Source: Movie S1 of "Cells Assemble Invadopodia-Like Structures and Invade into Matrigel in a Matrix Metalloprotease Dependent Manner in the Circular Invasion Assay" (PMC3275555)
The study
The authors adapt and characterise the circular invasion assay (CIA), a wound-closure type assay in which cultured cancer cells on glass are covered with extracellular matrix gel, so that they can be filmed or stained while in contact with the matrix.

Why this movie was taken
It is part of the basic description of the assay. MDA-MB-231 human breast adenocarcinoma cells were seeded in a glass-bottom dish around a silicone stopper. Once they had attached, the stopper was removed, leaving a cell-free space, and 50% Matrigel (4.5 mg/ml, about 0.8 mm high) was laid on top and set for 2 hours before medium was added. No inhibitor or siRNA is mentioned for this movie. Single panel, greyscale transmitted light (it looks like phase contrast), no fluorescent marker; at the start the cell layer is on the left and the cell-free space on the right. One image every 3 min; the printed clock runs from 00:00:00 to about 16:00:09 (h:min:s), although the caption says 18 hours. No scale bar in the frames.

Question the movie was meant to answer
How do the cells at the border of the cell-free space behave under Matrigel over time, and what shape and arrangement do they have?

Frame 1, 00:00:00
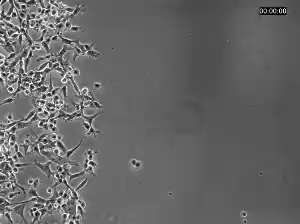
MDA-MB-231 cells are mesenchymal-like breast cancer cells that, from other work, have little E-cadherin, so they tend to hold each other loosely and can migrate singly. Here they sit on glass under Matrigel, a gel rich in laminin and collagen IV that resembles basement membrane. To advance, a cell must extend an actin-driven protrusion, grip glass or matrix through integrins, pull its body forward with myosin, and either squeeze through the gel or open it with proteases such as MT1-MMP. The stopper's removal gives border cells free space on one side, and the assay asks whether they enter it as individuals, chains or a sheet, and with what shape.

At the start the population forms a porous network rather than a tight epithelial sheet: spindle-shaped and branched cells touch end to end around cell-free gaps. Some border cells already point tapered processes into the free space, so they are attached and polarised, though one frame cannot show whether they are moving. Many others are round and phase-bright, probably poorly spread, dividing or dying, or sitting on neighbours. Beyond the border lie only a few isolated cells, probably stragglers from seeding or stopper removal. The gel itself gives no contrast, so its remodelling can only be inferred from the cells.

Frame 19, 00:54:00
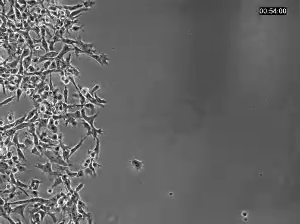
The cells are spreading and polarising more than they are invading. Over 54 minutes some of the round, phase-bright cells flatten and darken into spindle or branched shapes, so these were probably poorly spread after the stopper and gel steps rather than dividing or dying. Others, including several at the border, stay round and bright, so spreading is far from complete. A focus change could dim halos, but not give cells these new shapes. Integrin grip on glass and Matrigel, with actin-driven protrusion, is the likely basis.

The border advances unevenly, by less than a cell length. The upper projecting group goes furthest, stretching into a file behind a spiky-fronted tip cell that keeps contact with its followers. Lower down, an elongated cell comes to bridge two border clusters, and the lone cell just off the border lengthens beside its neighbours. Contacts are thus remade while cells move, favouring chains over a sheet so far.

The stray pair ahead spreads into a spiky mass but stays put, so spreading alone does not produce migration.

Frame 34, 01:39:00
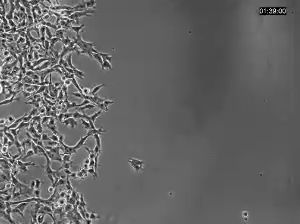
The border now pushes forward mainly at a few leading points, while cells behind keep spreading into the network. The middle group gains most, roughly half a cell length in 45 minutes, as its tip tapers into the free space and the oblique spindle cell beside it lengthens outward. The upper file gains less; its spiky front opens into diverging processes, perhaps from two cells sharing the lead. Followers stay attached, supporting chain-like advance. Actin protrusion is probably outpacing body traction, with the gel adding resistance, though its share cannot be separated here.

Lower down, the bridging strand persists and bows smoothly around its gap, as contractile cells anchored at both ends might, while the nearby front hardly advances. Below it, a short projecting process disappears, so protrusion is reversible.

The stray mass broadens and becomes angular, with an extension toward the border, but its body does not travel.

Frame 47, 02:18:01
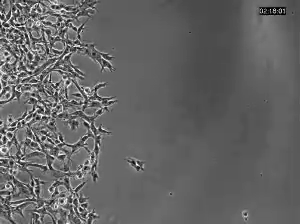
The invading front is gaining more leaders rather than moving faster: its tips gain only about a quarter of a cell length in 39 minutes. The upper file now ends in two separate tapered cells, which strengthens the idea of a shared lead. In the middle group, several neighbouring spindles point into the free space, still joined at their rears. At the junction above the bridged gap, a cell body shifts outward behind a branched, lengthening process, so here traction begins to follow protrusion.

Behind the upper file, cells align into a long cable running back into the population. Tension from the leaders, or followers streaming along a shared path, could produce this; the movie cannot separate them. The bowed bridge still holds, though cells along it change shape.

The stray mass narrows and separates into at least two dark bodies, extending a process toward the border. Its cells are remodelling their contacts and adhesions with little net travel, so polarity alone is not yet giving steady migration.

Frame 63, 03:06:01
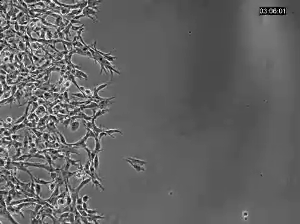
The front is now advancing by exchanging leaders: some cells lengthen while others pull back. The cell at the junction above the bridged gap has become the furthest leader, stretching into a slender forked spindle that gains about half a cell length in 48 minutes while staying joined at its rear. Below it, the end of the border strand also turns outward and lengthens. The middle group's foremost process extends, then retracts late in the interval, so its actin protrusion probably lacked adhesions firm enough to hold against contraction or gel resistance. The upper file splays several thin processes, its lower tip gaining most.

The long cable behind the upper file loosens into the network without its leaders falling back, so it was a transient alignment rather than a lasting tether. The bowed bridge, by contrast, persists.

The stray cells resolve into two spindles, joined at the ends facing the border and spread apart at the others. They polarise and elongate without a border behind them, but still barely travel.

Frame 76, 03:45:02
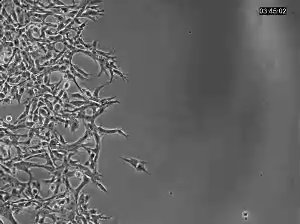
The front is advancing again, and its leaders are becoming slender and more chain-like. At the junction above the bridged gap, the forked leader resolves into a narrow file, apparently two cells end to end, that gains about a third of a cell length. The upper file's lower tip gains slightly more, while its upper tip stalls. Middle-group spindles converge on a shared forward tip, so the earlier retraction there was only a pause. Loss of side protrusions would concentrate actin assembly and traction along one axis; confinement by the gel probably helps.

Behind the junction, the border strand becomes a straight, smooth cable as contacts around a small neighbouring gap rearrange. That suggests contractile tension, though stretching by the leaders or cell realignment could also straighten it.

The stray pair draws together in its middle while extending at opposite ends, toward and away from the border. Such opposed pulling would explain its elongation with almost no net travel.

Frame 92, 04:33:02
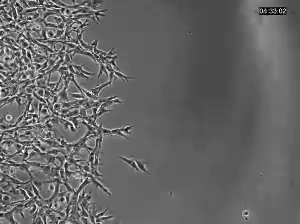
The front is now branching and linking sideways as well as advancing. Early in the interval, an outward-pointing cell above the middle group meets a process hanging from the upper file, and the contact holds, closing a loop around a cell-free gap. Without E-cadherin junctions such links probably form and break readily. In other work these cells make cadherin-11 but no detectable N-cadherin (PMC2650783), so cadherin-11 or shared matrix tracks could hold them.

The upper file's lower tip extends a fine process outward, while its body follows less. The narrow junction file forks into two diverging spindles, gaining only a fraction of a cell length, so its unbranched shape was temporary. In the middle group, the spindles that had converged separate again.

Behind the front, a diagonal cable of aligned cells appears and then loosens, as the earlier one did, and a round, bright cell flattens into a branched one, probably late spreading. The straight border strand becomes more irregular, weakening the case for sustained tension.

The stray pair, now two spindles side by side, still goes nowhere.

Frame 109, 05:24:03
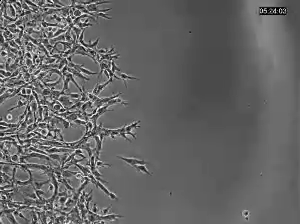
The front keeps creeping outward in small, unequal steps, while cells behind it rearrange to feed its strands. The lowest border group gains most, roughly half a cell length, and the lower oblique spindle pushes its blunt end outward while still joined at its rear. The junction file gains less, and its end breaks into several short, splayed processes. Actin is probably being spent on probing several directions, with too little coordinated traction to pull the body far.

Behind the junction, cells below the bridged gap line up into long parallel strands running toward the border, and others fill the gap's rear side while its border side stays a smooth arc. Followers are probably streaming along shared paths, though tension could also align them. The sideways link closing the upper loop still holds about an hour and a half after it formed, so these contacts can be lasting.

In the stray pair, one spindle extends alongside the other, but the pair hardly travels, again separating elongation from migration.

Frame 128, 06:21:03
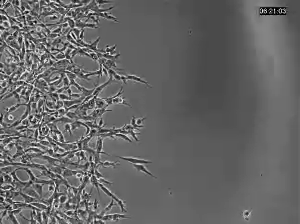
The front is now advancing mainly along two slender strands, while cells behind it consolidate their connections. The upper file's lower tip and the lower oblique strand each gain roughly half a cell length, the former as a thin, tapered spindle trailing attached followers. Continued rear contact favours chain-like invasion, but does not show whether leaders pull followers or followers push. The junction file barely gains while its end stays splayed, consistent with probing that yields little traction.

The sideways link stretches into a long, smooth strand, and early in the interval a cell inside the loop reaches across to the upper file and stays attached, dividing the space. Tension or cell elongation could straighten the link. Cells also send processes into the formerly bridged gap, breaking up its smooth arc, so the population fills internal spaces as well as moving outward.

In the middle group a cell turns rounder and brighter, perhaps detaching or entering mitosis; no division is visible. The stray spindles lengthen with little net travel.

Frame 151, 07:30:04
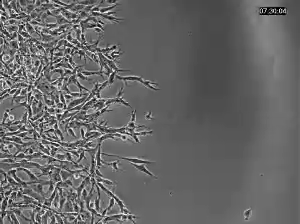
Contacts at the front are now being broken as well as made, and two small cells leave their strands. At the splayed end of the junction file, a small leading cell loses its visible link by about 07:05 and sits just ahead, short and spiky. On the border strand facing the stray pair, another small cell that had been edging outward comes free at about 06:40, but by about 07:15 a thin rear process again reaches the border. Each has moved less than a cell length, so release of adhesion, perhaps helped by opposed pulling, is not yet sustained single-cell invasion. Processes too thin to resolve could still join either cell.

In the stray pair, the upper spindle's long, fine rear process appears to meet a short process from the border strand early in the interval, while its front barely gains. Reattachment thus comes from extension on both sides more than from travel.

The upper file's lower branch gains about a third of a cell length, with followers attached. Its sideways link and the cell crossing the loop also persist, so chains remain the main mode of advance. The rounded middle-group cell seems to have respread without visible division, making lasting detachment unlikely.

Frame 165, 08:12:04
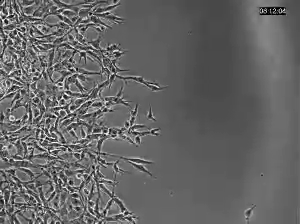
The released cell survives and repolarises, but still does not migrate. Over 42 minutes the cell ahead of the junction file changes from short and spiky to a tapered spindle, yet its body barely shifts and its long axis lies roughly along the border. It therefore has adhesion and actin protrusion without a persistent outward direction. The far lone cell near the edge of the field likewise stretches out processes with little travel, so free space alone does not provide one.

The attached strands do gain ground: the upper file's lower tip and the junction file's tip each advance about a third of a cell length, with followers still joined. Shared traction, or a matrix path opened by the leaders, could explain this; the movie shows neither.

Beside the stray pair, a small compact cell sends out long processes, one toward the lower border strand. The pair's rear process still seems to reach the border while its front stalls, so reattachment has not restarted its advance.

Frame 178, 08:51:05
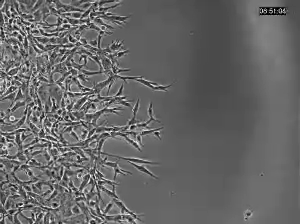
The released cell is being recaptured by the junction file, so its separation was a temporary loss of contact rather than the start of single-cell invasion. Its body barely moves. Late in the interval its near end and a cell from the file come together, and it now forms a side branch. Protrusions meeting by chance could explain this, as could guidance by matrix or soluble cues. Nearby, a small cell at the file's tip appears to come loose and sits just beside it, so contacts are still being exchanged.

The upper file's lower tip extends a fine, curved process early, then gains little as its body follows slightly: probing again runs ahead of traction. The upper stray spindle and the lowest border group creep outward by a small fraction of a cell length.

The far lone cell withdraws its processes and becomes compact and bright. Weakened adhesion, mitotic rounding or early death could all do this; no division is visible yet.

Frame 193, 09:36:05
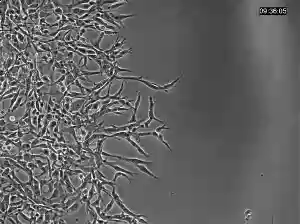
The border strands are reorganising their leaders again, and the junction file's loosened tip cell becomes part of the advance. That small cell lengthens steadily into an outward-slanting spindle and now appears joined to the file, giving it a forked end. Reattachment and polarisation coincide, but contact could guide protrusion, or protrusion could restore contact. The upper file's lower tip swings to a new heading and gains roughly a third of a cell length, its body following, so traction now catches up with earlier probing.

The stray pair loses length: the upper spindle's front retracts early, and the lower one's rear shortens while its front holds. Contractility is probably releasing weaker adhesions at opposite ends, without carrying the pair forward. Just behind, a border cell straightens into a spindle alongside them.

Deeper in the population, the long strands loosen and a cell moves into a small gap.

The far lone cell becomes two-lobed. Division now looks more plausible, though blebbing or death could look similar.

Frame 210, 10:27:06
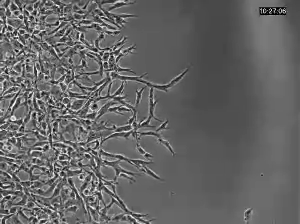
The border strands are linking sideways into a network while the furthest leader keeps advancing. Late in the interval the recaptured cell, now a branch of the junction file, stretches along the border until its free end meets, or nearly meets, the upper file. Its neighbour also points a forked end there. Tips probably probe until they find another cell, where adhesion could stabilise them, but chance meeting or matrix guidance would look the same.

The upper file's lower tip cell straightens and gains about a third to half a cell length on its new heading, while the bend behind it stays put. A follower sends a process off the file's side, so followers can also probe free space. Below the junction file, an oblique spindle lets go at its rear and stands free from about 10:00, until a thin process from the file reaches it by about 10:27. It gains little meanwhile: rear release again without matching advance, followed by recapture.

The far lone cell darkens and becomes tapered again. This respreading makes death less likely, but two separate daughters are not resolved, so division remains unproven.

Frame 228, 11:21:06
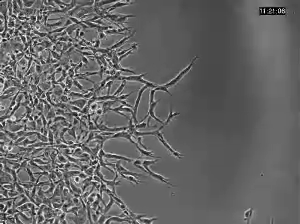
The sideways links are becoming an established network, which then continues to advance at several tips. The recaptured cell keeps its contact with the upper file. Its forked neighbour joins the file about midway through, then straightens into a long strand that closes a loop. Adhesion probably stabilises these meetings; tension or simple elongation could straighten the strand.

The upper file's lead cell moves little until about 11:06, when a fine process becomes visible about a third of a cell length ahead of the shaft; the thick cell body has not caught up by 11:21. This is fast protrusion ahead of traction rather than a lurch of the whole cell, though a process this thin may have grown before it could be resolved. The junction file's forked tips also creep outward, and the front of the stray pair restarts, gaining about a third of a cell length as its contact with the border strand thins or breaks. Rear release may have helped.

In the middle group, a rounded cell brightens and two adjacent round bodies appear. This is the best candidate for division so far, though a neighbour rounding up could look similar.

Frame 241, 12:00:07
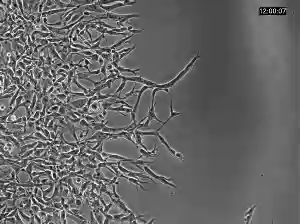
The front is gaining little ground and putting its effort into closing the network. The junction file's upper fork becomes a slender three-armed cell, and one arm lengthens steadily toward a side process of the upper file until the two nearly meet, almost closing a second loop. Guided probing or chance would both fit. The upper file's lead tip barely advances, but the bend behind it smooths and its shaft thickens into what look like parallel strands, so a follower has probably moved up alongside it.

The junction file's lower tip ends in a rounded, bright knob, suggesting lost grip or local blebbing. The lower stray spindle edges outward, while its partner now seems to merge with the border strand. Near the upper edge of the field, border spindles straighten and lengthen slightly outward.

In the middle group, the smaller round body disappears or flattens while the larger stays round with a dark centre. Sister cells usually respread at similar times, so this weakens the division candidate.

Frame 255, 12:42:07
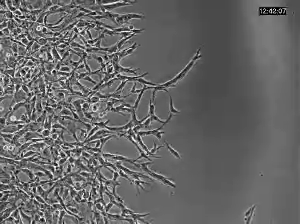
The network is now shedding a cell as its other links hold. At the junction file's lower tip, the knob noted at 12:00 separates from the shaft by about 12:21. The shaft then shortens back to a stub with small processes, and by 12:38 the detached piece has become a slender spindle. It was therefore probably a small rounded cell rather than a bleb. Contraction of the shaft could have broken a weak contact, or the small cell could have let go first. It lies along its old outward path but has hardly travelled, so this is release without sustained single-cell migration so far.

The three-armed cell's upper arm thickens as its body seems to shift into it, and it now meets or nearly meets the upper file. The upper file's tip extends finer processes with little body advance, so probing again leads traction. Below the junction, paired strands lengthen slightly.

In the middle group, a small round body reappears beside the larger one, leaving division, rounding or death unresolved.

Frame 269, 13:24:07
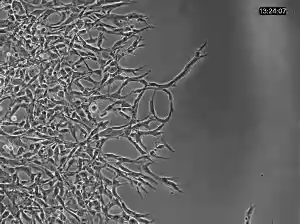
The network is consolidating while its outer tips keep creeping forward. The three-armed cell withdraws its outward side process by about 12:57 and becomes a smooth arc joining the upper file to the junction file, so the second loop now looks closed. Losing a competing protrusion once both ends are anchored probably lets contractility smooth the cell, though withdrawal and contact may be coincidental.

The shed cell is recaptured by the junction file. It slides back along its old outward path until its rear meets the file's stub at about 12:54, and by 13:09 its tip has withdrawn roughly its own length. From 13:12 a thin spindle lies on the same path beside a branched neighbour and lengthens outward; it may be the same cell letting go of the file again, or part of the neighbour. Release has again failed to become sustained single-cell invasion.

The lower stray spindle and some upper border tips gain roughly a third of a cell length. The upper file gains slightly less, with a forked end, suggesting protrusion and traction both continue.

In the middle group, the smaller round body stretches into an elongated, still phase-bright shape while the larger stays round as neighbours pull away. More than two hours after the candidate division, such prolonged rounding makes ordinary mitosis less likely; arrest, detachment or death remain possible.

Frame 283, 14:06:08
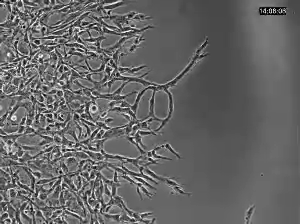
The network is straightening its roots and holding its loops, while outer tips advance in short bursts. At the base of the upper file, cells align into a smoother, thicker cable, and a neighbouring process pulls back from it, leaving the innermost strand as a clean arch. Tension, or simple alignment of followers, could produce this. The second loop persists although the lower end of its arc-shaped cell slides along toward the junction file's outward spindles, so these contacts are mobile rather than fixed.

The lower stray spindle gains roughly a third of a cell length in the first 15 to 20 minutes, then stalls. The upper file's forked tip barely advances. The thin spindle beside the branched neighbour, perhaps the recaptured cell, lengthens at both ends until its rear reaches back to the junction file. It then lets go there and by 14:06 joins the neighbour clearly instead. It now leads a strand from a new anchor, so changing partners does not prevent protrusion into free space.

Behind the front, another long cable forms and loosens. The large middle-group cell remains round, making ordinary mitosis still less likely.

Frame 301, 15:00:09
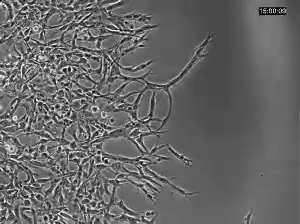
The network holds its loops while its outer strands extend, and the spindle that may be the once-recaptured cell is now the most active leader. It lengthens outward by roughly half a cell length, while a thin rear contact with its branched neighbour appears to persist. Its end turns bright and knobbed, so protrusion may be losing grip again. The lower stray spindle gains about a third of a cell length and merges into a long, straight strand rooted in the border. It now advances as part of a chain, whether by better-coordinated traction or use of an opened matrix path.

The upper file gains less, its side tip staying put. Both loops persist, so these contacts can outlast changes in the cells around them. Behind the file, cells align into parallel strands. The far lone cell draws in its border-facing end and slips toward the edge of the field.

Deeper in the population, two dark bodies lie side by side between bright edges from about 14:24 to the end of the interval. They could be daughters, but no rounded mother cell is seen before them, so close neighbours are as likely. In the middle group the large cell remains round and the smaller body beside it rounds up again, favouring detachment or death over ordinary mitosis.

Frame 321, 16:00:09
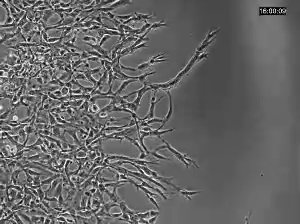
The front ends the movie still invading as elongated, mostly connected chains, with contacts being remade to the last. The leader below the junction replaces its bright knob with a forked tip, advances slightly, and stretches its rear until it meets or nearly meets the junction file's outward spindle. The knob was therefore a passing loss of grip. The lower stray spindle does the reverse: its tip barely gains while its body becomes compact and spiky on a very thin link, so its merger with the border strand was less secure than it looked.

The upper file's lead tip gains modestly, and a border cell above the loops sprouts splayed processes as its rear contact thins. Both loops hold, and a straight cable forms below the junction, through tension or alignment. The far lone cell all but leaves the field, so it is not permanently stuck, though its path cannot be followed.

Deeper in, the two dark bodies stay side by side until about 15:33 before blurring into their neighbours. More than an hour with little separation weakens, without excluding, the idea that they are daughters. Another cell rounds up nearby, while the middle group's round cells persist.

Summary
MDA-MB-231 cells advance under Matrigel by repeatedly extending processes, gripping glass or matrix, and pulling their bodies forward. Actin, integrins, myosin and proteases probably drive this, but none is visible here. In the first few hours, round, poorly spread cells flattened into spindles and the porous layer began to fill in. By 03:45 a few border cells led slender files, with followers attached. From about 03:50 cells also linked sideways. At least four cells came loose from their strands, at about 06:40, 07:05, 10:00 and 12:20, and each met the network again within roughly 25 to 100 minutes. Between 10:27 and 13:24 side branches joined the upper and junction files, closing loops that persisted to 16:00. The upper file went furthest, roughly four to five cell lengths, often probing before its body followed. The border as a whole advanced about two-thirds as far. Behind it, the cells became a denser meshwork, with temporary cables of aligned cells.

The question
Border cells enter the free space mainly as elongated spindles in end-to-end or side-by-side chains, which branch, exchange leaders and join into loops. They form neither a smooth sheet nor a stream of single cells. The 03:45 frame shows the first slender files, 08:12 long strands and a briefly separate cell, 12:00 the branching network, and 16:00 closed loops and outward-aligned spindles.

The movie answers clearly for shape and arrangement, but only partly for behaviour. Without labels it cannot show junctions, matrix degradation, depth in the gel or who drives whom. Compression makes fine contacts appear in steps, so their times are approximate. It also shows one region and has no uncovered control. Companion movies of the same study help: on fibronectin without a gel these cells are flat with fan-like lamellipodia, which fits the gel favouring elongation, although the coating also differs. The metalloprotease inhibitor GM6001 cut advance under the gel to less than half over 37 hours, so proteases probably matter here too.

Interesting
1. Released cells polarised but hardly travelled outward before rejoining, and one slid back to the file it had left. The far lone cell stayed within about its own length until 14:06, then slipped nearly out of the field. Contact may support persistent outward migration. Confidence is low to moderate: there are few cells, and in a companion movie isolated cells do move slowly, leaving tunnels in the gel. Sparse and dense seeding and tracking would test this, with knockdown of cadherin-11, which these cells make in other work while lacking detectable N-cadherin (PMC2650783).

2. Side branches closed loops, and the three-armed cell lost its outward process at about 12:57, as the second loop closed. Contact may suppress competing protrusions. The loops are clear, but the mechanism is a guess. Filming Rac activity and F-actin, then cutting one link by laser, would test it; matrix imaging would show whether tracks guide meetings.

3. A middle-group cell stayed round with a dark centre from about 11:00 to 16:00, with no division resolved there or anywhere else. Mitotic arrest, death or one cell enclosing another could explain it. The prolonged rounding is fairly certain, its cause unknown. Histone and membrane reporters with a death dye would separate these.

